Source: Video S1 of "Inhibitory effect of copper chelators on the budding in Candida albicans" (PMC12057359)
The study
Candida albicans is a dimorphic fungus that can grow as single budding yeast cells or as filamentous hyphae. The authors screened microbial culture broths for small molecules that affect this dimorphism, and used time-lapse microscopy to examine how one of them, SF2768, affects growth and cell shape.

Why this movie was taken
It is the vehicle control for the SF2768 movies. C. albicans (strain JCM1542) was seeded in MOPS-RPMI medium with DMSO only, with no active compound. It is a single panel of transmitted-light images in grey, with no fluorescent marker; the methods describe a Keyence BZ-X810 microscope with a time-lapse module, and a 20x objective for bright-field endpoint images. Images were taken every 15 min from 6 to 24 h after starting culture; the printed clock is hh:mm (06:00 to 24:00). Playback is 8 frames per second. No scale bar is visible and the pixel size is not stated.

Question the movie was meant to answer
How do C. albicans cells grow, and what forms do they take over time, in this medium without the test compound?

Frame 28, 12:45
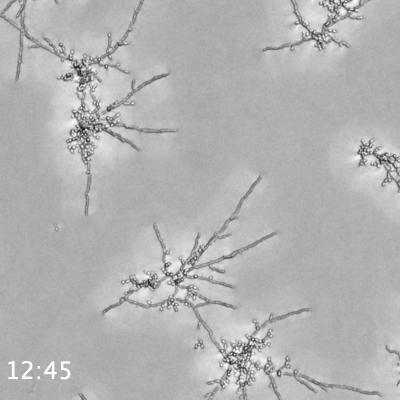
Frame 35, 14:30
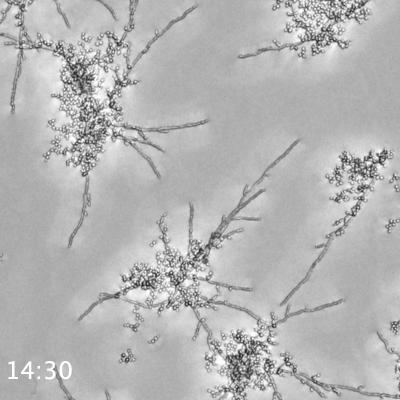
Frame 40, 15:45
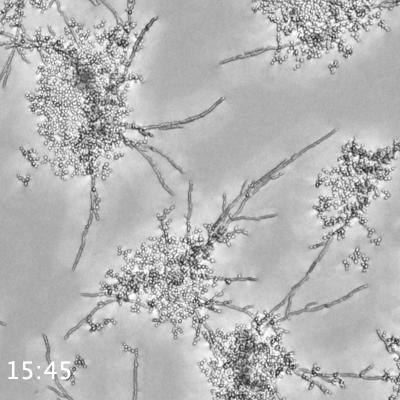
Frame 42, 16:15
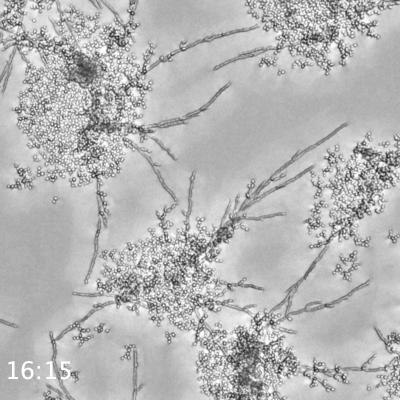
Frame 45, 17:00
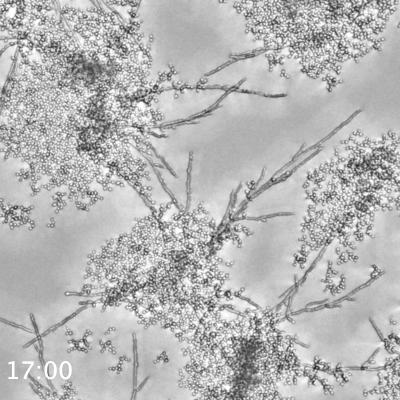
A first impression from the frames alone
Released yeast stay yeast in a medium that made their ancestors filament, while existing tips stay hyphal. Seen: by 06:00 most cells in this medium carry filaments, yet the loose groups present from about 12:00 onward gain round cells and show no germ tube I can make out, even well away from a mat. In the same hours, tips in the same fluid keep extending as hyphae. Established: farnesol is reported to block new germ tubes more effectively than it stops committed hyphae, and inoculum density suppresses germination. Other work also describes biofilm-dispersed yeast as primed to filament, which is not what these cells appear to do. Inference: growth form here may depend on lineage history as well as on the current medium. Either the medium changed so that it blocks initiation but not maintenance, or lateral yeast inherit a yeast state. This hysteresis is distinct from the base-to-tip pattern already described.

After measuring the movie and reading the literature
Loose Candida yeast keep budding beside growing filaments
In a medium where seeded Candida cells had grown filaments, the two loose groups of round cells that could be followed kept dividing as round cells for two to three hours, while filaments beside them kept extending and sprouting new branches.

The deciding experiment is missing: nobody moved the loose yeast, or fresh inoculum, between fresh and conditioned medium. What follows is a seen behaviour with an untested cause.

Candida albicans seeded in this medium first makes filaments. At 06:00, five of six seeded objects clearly bear tubes or elongated outgrowths; the sixth is out of focus. Filaments later bud round lateral yeast, and loose round groups appear near them. Their detachment was not captured for the groups followed, so that they were shed is inference.

In all six loose groups tracked, two in this movie and four in the washout movie, no sustained germ tube was seen. In this movie one doublet becomes about 10-13 round cells in three hours, and another group grows from 115 to 310 pixels in 2.25 hours. In the washout movie two groups clearly grow, one probably does and then dips, and one splits with little net area gain. A nearby hyphal tip advances about 16 pixels per hour, one tip measured by eye, so a germ tube begun early would have outgrown the cluster. Two automatic tube detectors failed their controls, so absence of tubes is a visual judgement.

The first reader contrasted starting hyphae with continuing them. That needs correction: hyphae start new side branches in the same area and hours, and do so abundantly in the washout movie while loose yeast bud between them. The copper movie shows the same coexistence, untracked. This excludes a medium that forbids all new hyphal outgrowth. It does not exclude one that forbids germ tubes from yeast cells only. The washout movie is not a clean fresh-medium test, because its medium was 7-12 hours old by then and a mat was forming nearby.

With farnesol from time zero some seeded cells still elongate before budding takes over. This suggests that filamentation is a response of the seeded generation, perhaps resting cells moved into new medium. An inherited yeast state is possible but not required, and yeast dispersed from biofilms germinated more readily than planktonic yeast when re-plated (PMC2847914), which speaks against it.

The source paper describes lateral budding and later yeast growth and suggests quorum sensing and copper (Figs 2, 3, 5, S3). In the parts read it does not follow loose cells. Most of its main-text Methods was not reached, so inoculum state and temperature are unverified.

Verdict: the observation is confirmed in a small sample and repeats. History dependence is partly supported; its mechanism is undecided. What is new is modest: a live side-by-side view of a broadly known behaviour.

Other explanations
1. Accumulated farnesol or another medium change blocks germ tubes from yeast but spares hyphae, about 0.4. For: added farnesol gives yeast (paper); the authors suggest quorum sensing. Against: loose yeast stay round while sparse, e.g. pair C in S3. Farnesol was not measured. Not excluded.
2. Copper in the medium favours yeast budding, about 0.2 as a contributor, overlapping with the others. For: Fig 5. Against: it does not by itself explain two forms side by side; yeast groups are already present at 24:00 in S6.
3. Loose groups are seeded cells that drifted in ungerminated rather than shed lateral yeast, about 0.1. For: detachment of A and B was not captured, and drifting objects occur. Against: they appear beside hyphae bearing lateral yeast, and more appear as lateral yeast become abundant.
4. Cells dead or not dividing: under 0.03 for A, B, C, F; D's area barely rises and it was not cell-counted.
5. Germ tubes missed by focus or resolution: about 0.05 for tracked groups. A few S3 groups at frames 46-52 look slightly elongated or blurred and merged mats were not scored.

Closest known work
NEAREST OPENED: PMC2847914. Same: filaments constitutively make lateral yeast; cells dispersed from biofilms are mostly yeast, under continuous flow. Differs: no tracking of released groups beside hyphae; dispersed cells germinated more readily than planktonic yeast when re-plated. Left as new: only the side-by-side time-lapse of 6 loose groups multiplying as yeast while hyphae beside them start branches.
PMC12057359 (opened, source): same movies and sequence; does not treat the fate of loose yeast in the parts read.
Search openings only, not opened: PMC6106089 (dispersed cells molecularly distinct); PMC7439482 and PMC8139900 (Cbk1-Ace2 and hypha-to-yeast, birth of lateral yeast); PMC9527597 (bistable switch model); PMC6968649 (hyphal initiation, Nrg1, farnesol).

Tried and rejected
Bright-spot detector marked hyphal edges as cells; line-erosion tube detector marked yeast clusters as tubes. Both failed their controls, so there is no automatic measure of 'no tube'. Group A areas at f24-28 dropped (hypha included). 'The medium forbids all new hyphal outgrowth' rejected, because hyphae start branches in S1 and S3. 'S3 is a clean fresh-medium test' also rejected: its medium was 7-12 h old when the groups were tracked. 'Loose cells are inert' rejected for A, B, C, F. Measurements against: D nearly flat, E falls at the last point, C slow, A and C each dip once.

